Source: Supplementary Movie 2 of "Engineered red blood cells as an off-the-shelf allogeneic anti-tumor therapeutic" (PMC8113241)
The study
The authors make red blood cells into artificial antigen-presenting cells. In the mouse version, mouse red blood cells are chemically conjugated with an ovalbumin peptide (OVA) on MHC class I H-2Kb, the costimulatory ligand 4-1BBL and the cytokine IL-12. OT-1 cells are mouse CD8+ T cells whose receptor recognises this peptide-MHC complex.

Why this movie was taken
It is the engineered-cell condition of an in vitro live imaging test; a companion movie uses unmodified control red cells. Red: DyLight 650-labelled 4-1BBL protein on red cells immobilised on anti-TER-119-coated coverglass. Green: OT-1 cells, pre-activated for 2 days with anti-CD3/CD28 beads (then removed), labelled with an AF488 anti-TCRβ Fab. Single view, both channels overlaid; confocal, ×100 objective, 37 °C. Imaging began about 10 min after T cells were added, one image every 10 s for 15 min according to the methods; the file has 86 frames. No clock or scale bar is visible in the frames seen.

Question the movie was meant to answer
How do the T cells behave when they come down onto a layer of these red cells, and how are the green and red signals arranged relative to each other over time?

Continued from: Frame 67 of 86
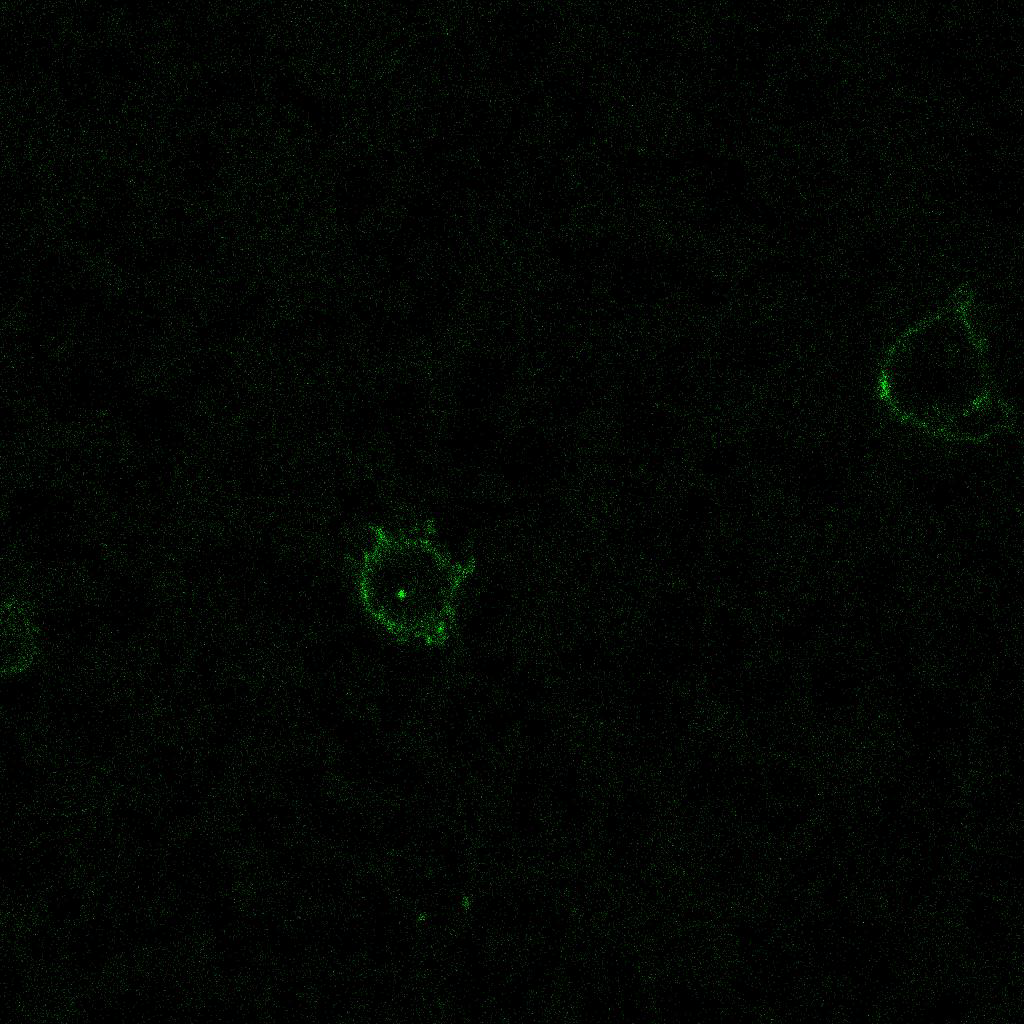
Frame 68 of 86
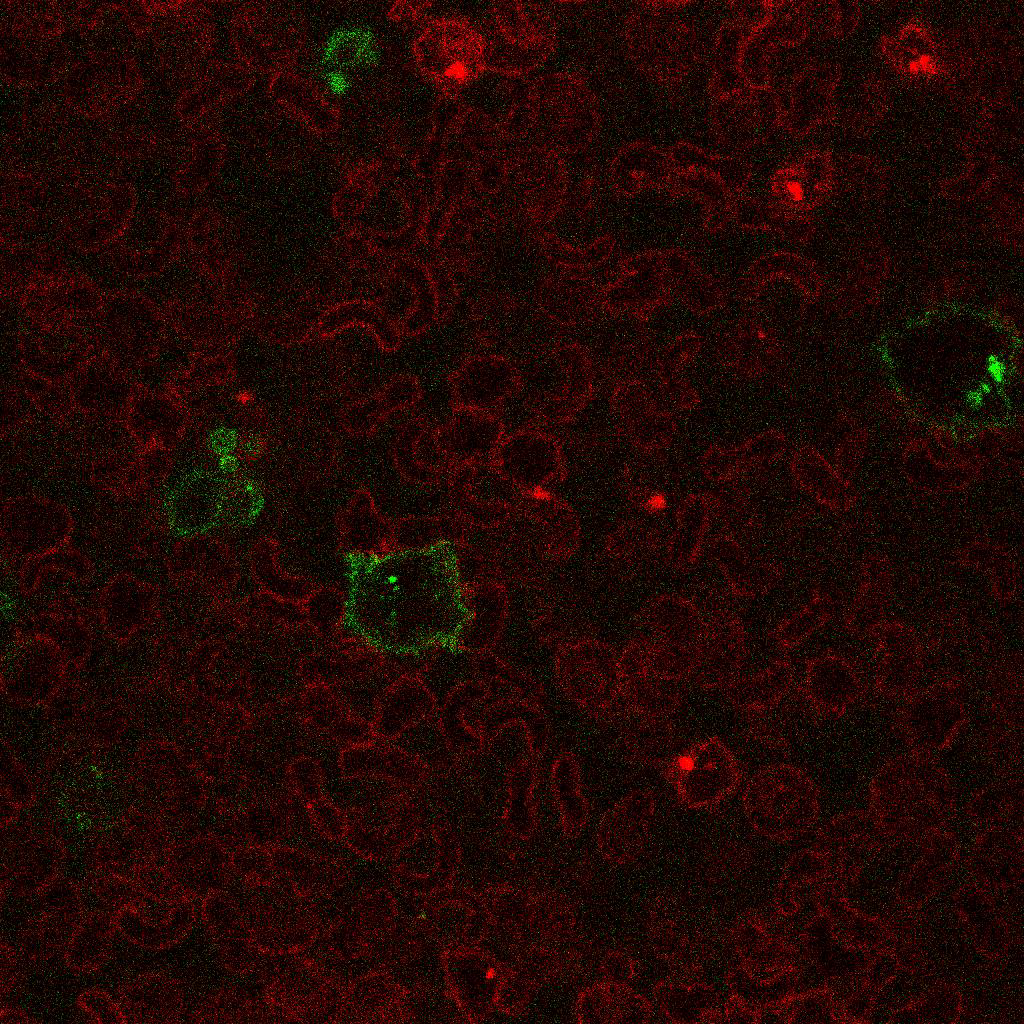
The red cells were intact and attached throughout: within 10 seconds the whole 4-1BBL-bearing layer, dense clumps included, is back. The blebbed T cell and the distant TCR-covered body return with it, so a brief focal excursion, probably upward, explains the loss better than a channel dropout.

That excursion gives a rough vertical comparison. The first OT-1 cell is broader and nearly square among the red cells, with TCR-bearing corners, but was smaller and rounder at the other level. It is therefore probably spread or wedged at the red-cell layer with its body rising above, although 10 seconds also allows real remodelling. A compact 4-1BBL spot again marks the edge of a red cell at the upper contact, but it carries little TCR.

The second OT-1 cell's bright TCR clusters appear only at this level, perhaps gathered toward the red cells, but without matching 4-1BBL enrichment. The distant body, now a ring with a bright bud, looks more like a small blebbing cell or fragment than my earlier "descending cap".

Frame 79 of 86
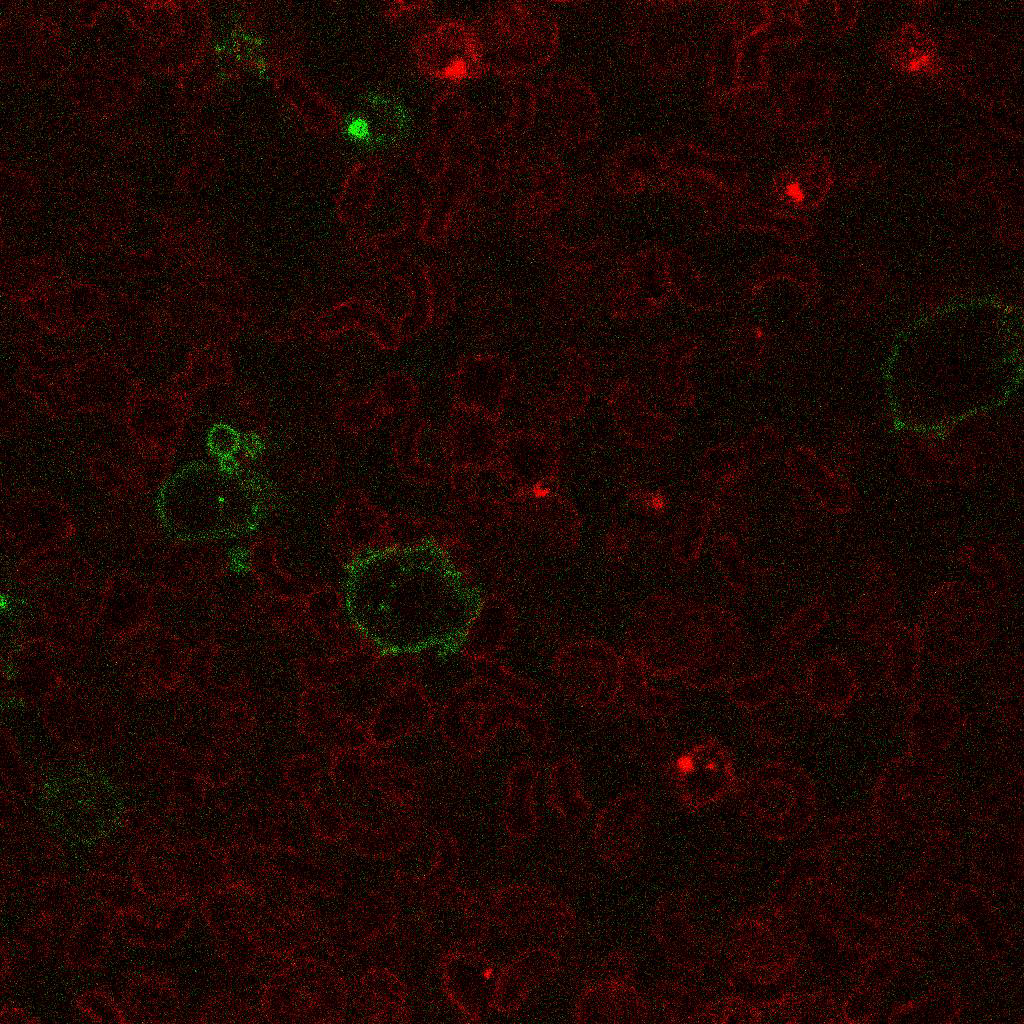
The OT-1 cells now show different kinds of encounter with the same red-cell layer. The first stays anchored: it tightens, sends a TCR-bearing lobe between red cells for about 10–20 seconds, withdraws it and spreads into a broad oval. The 4-1BBL spot on the red cell at its upper contact stays for most of this interval and stands out at up to about 2.5 times ordinary membrane, but it is TCR-poor until the T cell's rim reaches it for about 20 seconds, and it is gone by the end. The layer's 4-1BBL has dimmed steadily without loss of sharpness, which fits bleaching, so weaker overlap does not show disengagement.

The small distant body covers most of a red-cell diameter in about 50 seconds, then nearly stops. Its bright TCR cap is already present on the way, moves from its rear to its side, and is tightest after it slows. Rotation or drift fits this better than receptor swept rearward by crawling.

Another TCR patch appears among the red cells within 10 seconds, spreads little and is gone within about 50 seconds, suggesting a touch from above without stable adhesion. A fainter, speckled one arrives beside the small body and stays.

The second cell's bright clusters vanish, return and vanish again while red cells remain in section, weakening my suggestion of gathering toward them. The blebbed cell keeps its spheres, but its body broadens.

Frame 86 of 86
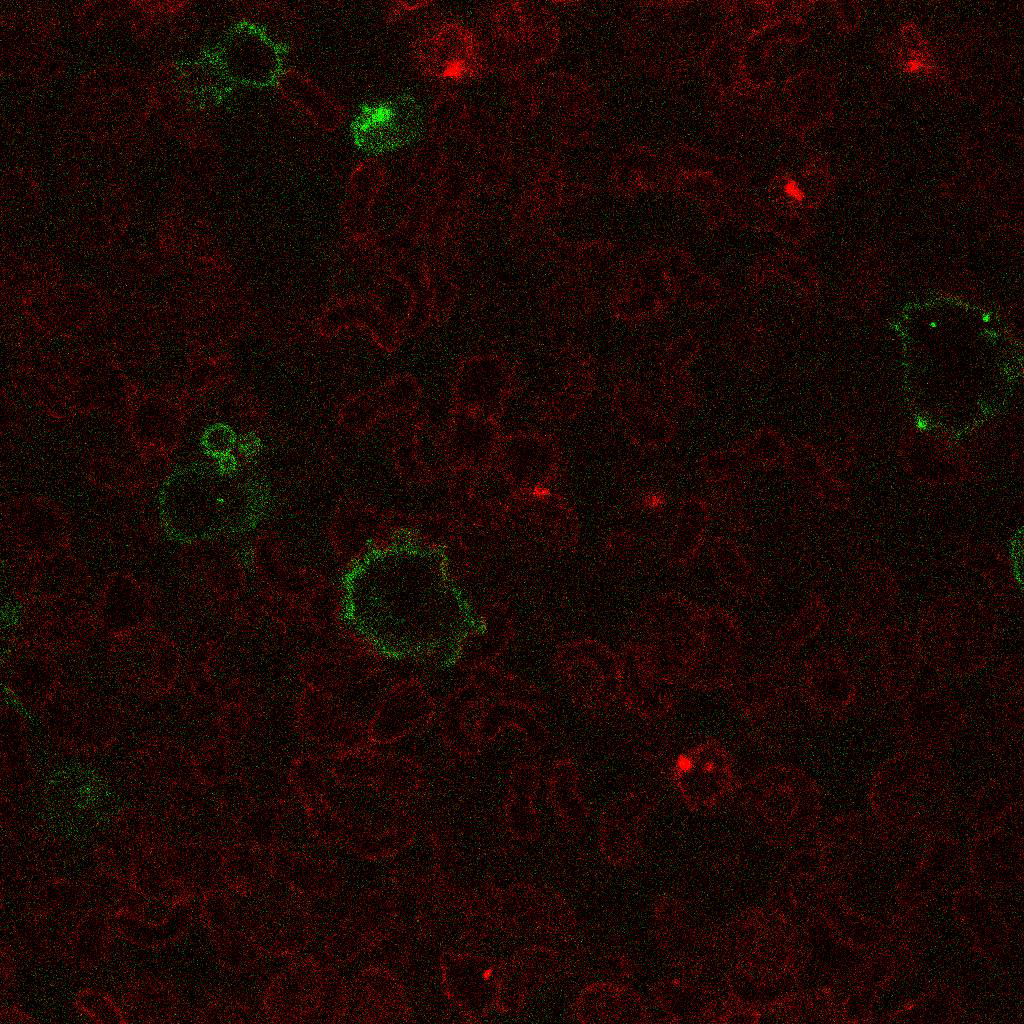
Another OT-1 cell appears to settle into the red-cell layer as the movie ends. Within about 30 seconds its speckled TCR patch opens into a ring around a dark interior; it then keeps changing outline, briefly extending a broad lobe and ending with a ragged skirt on one side and a red cell close by. A cap entering the section, then the cell body, would give this sequence, as would active spreading.

The first OT-1 cell stays anchored while its outline tightens and spreads again into corners and spikes. Two or three internal TCR puncta brighten, then are gone by the end, fitting mobile vesicles. The second cell's clusters return once more as it narrows.

The small capped cell stays put while its TCR cap loosens, shifts sides and spreads into a patch, as rotation or lateral drift of receptor would do. The blebbed cell barely changes.

Across the movie, OT-1 cells can hold and repeatedly probe these red cells, but TCR and 4-1BBL overlap only in patches, and the 4-1BBL spot that recurs at one contact is mostly TCR-poor. In the companion movie an OT-1 cell also keeps its site among unmodified red cells for about 12 minutes before leaving the section, so persistence alone does not show antigen-driven adhesion.

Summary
The engineered red cells form an anchored carpet that passively presents OVA-H-2Kb, 4-1BBL and IL-12, while the OT-1 cells supply the motion and adhesion. One OT-1 cell is already among the red cells at 0 min and stays at that site for about 14 min. It repeatedly spreads, pushes TCR-bearing lobes and corners between neighbours, and contracts, probably through actomyosin activity. From about 2 min a compact 4-1BBL spot marks its upper red-cell contact on and off: to about 5.3 min with short gaps, at 6.5–7.5, 9.5–10.3 and 11.2–12.8 min, and briefly near 13.3 min. A second spot, at 3.7 min, is gone within about 20 s. TCR puncta move within its outline from about 3 min.

A second OT-1 cell lands at about 1 min, moves roughly two-thirds of a red-cell diameter at 3–4 min, then stays against red cells, with TCR clusters that come and go. A blebbed TCR-bearing body arrives at 6.7 min and persists. After about 10 min, further T cells or fragments enter, and one small capped body travels briefly. The 4-1BBL loss at 11 min was probably a focal excursion; the gradual dimming fits bleaching.

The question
The movie answers this partly. OT-1 cells vary: they enter the layer within 10–20 s; one remains at its site throughout, one moves and then stays (frames 18–86), one small body moves and then stops (68–86), and one TCR patch appears and fades (71–76). TCR mainly outlines the T cells and 4-1BBL the red cells. They overlap in small patches where cells meet, but over the first 5 min 4-1BBL lies along only about a quarter to a third of the first cell's TCR rim, no more than the same outline laid at random over the layer; bleaching makes later values unreliable. The recurring 4-1BBL spot is mostly TCR-poor (13–33, 40–46, 58–63, 68–78), so no lasting shared cluster is seen.

Antigen dependence, signalling and activation are not shown. In the companion movie one OT-1 cell also holds its site among unmodified red cells for about 12 min before leaving. It is rounder and about half the sectional area of the first cell here, with fewer protrusions, but one cell per movie and possibly different sectioning levels cannot make this an antigen effect. Bead activation may itself contribute: in other T cells, TCR stimulation leaves several lamellipodia and impaired migration for up to two hours after the stimulus is removed (PMC2928276).

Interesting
First, TCR puncta move inside the first OT-1 cell without visible 4-1BBL (34, 56, 68). They may be endosomes carrying receptor without captured ligand, although faint 4-1BBL could be missed. I am fairly confident they are internal, but not that red cells induced them, since Jurkat T cells also internalise TCR at rest (PMC5913236). Z-stacks, a surface-Fab acid strip and red cells with irrelevant peptide would test this.

Second, one T cell carries hollow TCR-bounded spheres that persist for about 7.5 min (41–86). Blebbing or death is plausible, perhaps from prior activation or handling; my confidence is moderate, and low for any red-cell cause. Annexin V, a viability dye and control red cells would help.

Third, the 4-1BBL spot recurs on the edge of a red cell that the first OT-1 cell keeps bending (13–33, 40–46, 68–78). 4-1BB may gather its ligand there, but a clump already on that red cell, or pinched membrane, moving in and out of the section fits as well, since bright clumps also occur on red cells far from T cells; my confidence in receptor-driven gathering is low. Labelling 4-1BB and a neutral red-cell membrane dye, with 4-1BB blockade and volumetric imaging, would distinguish them.

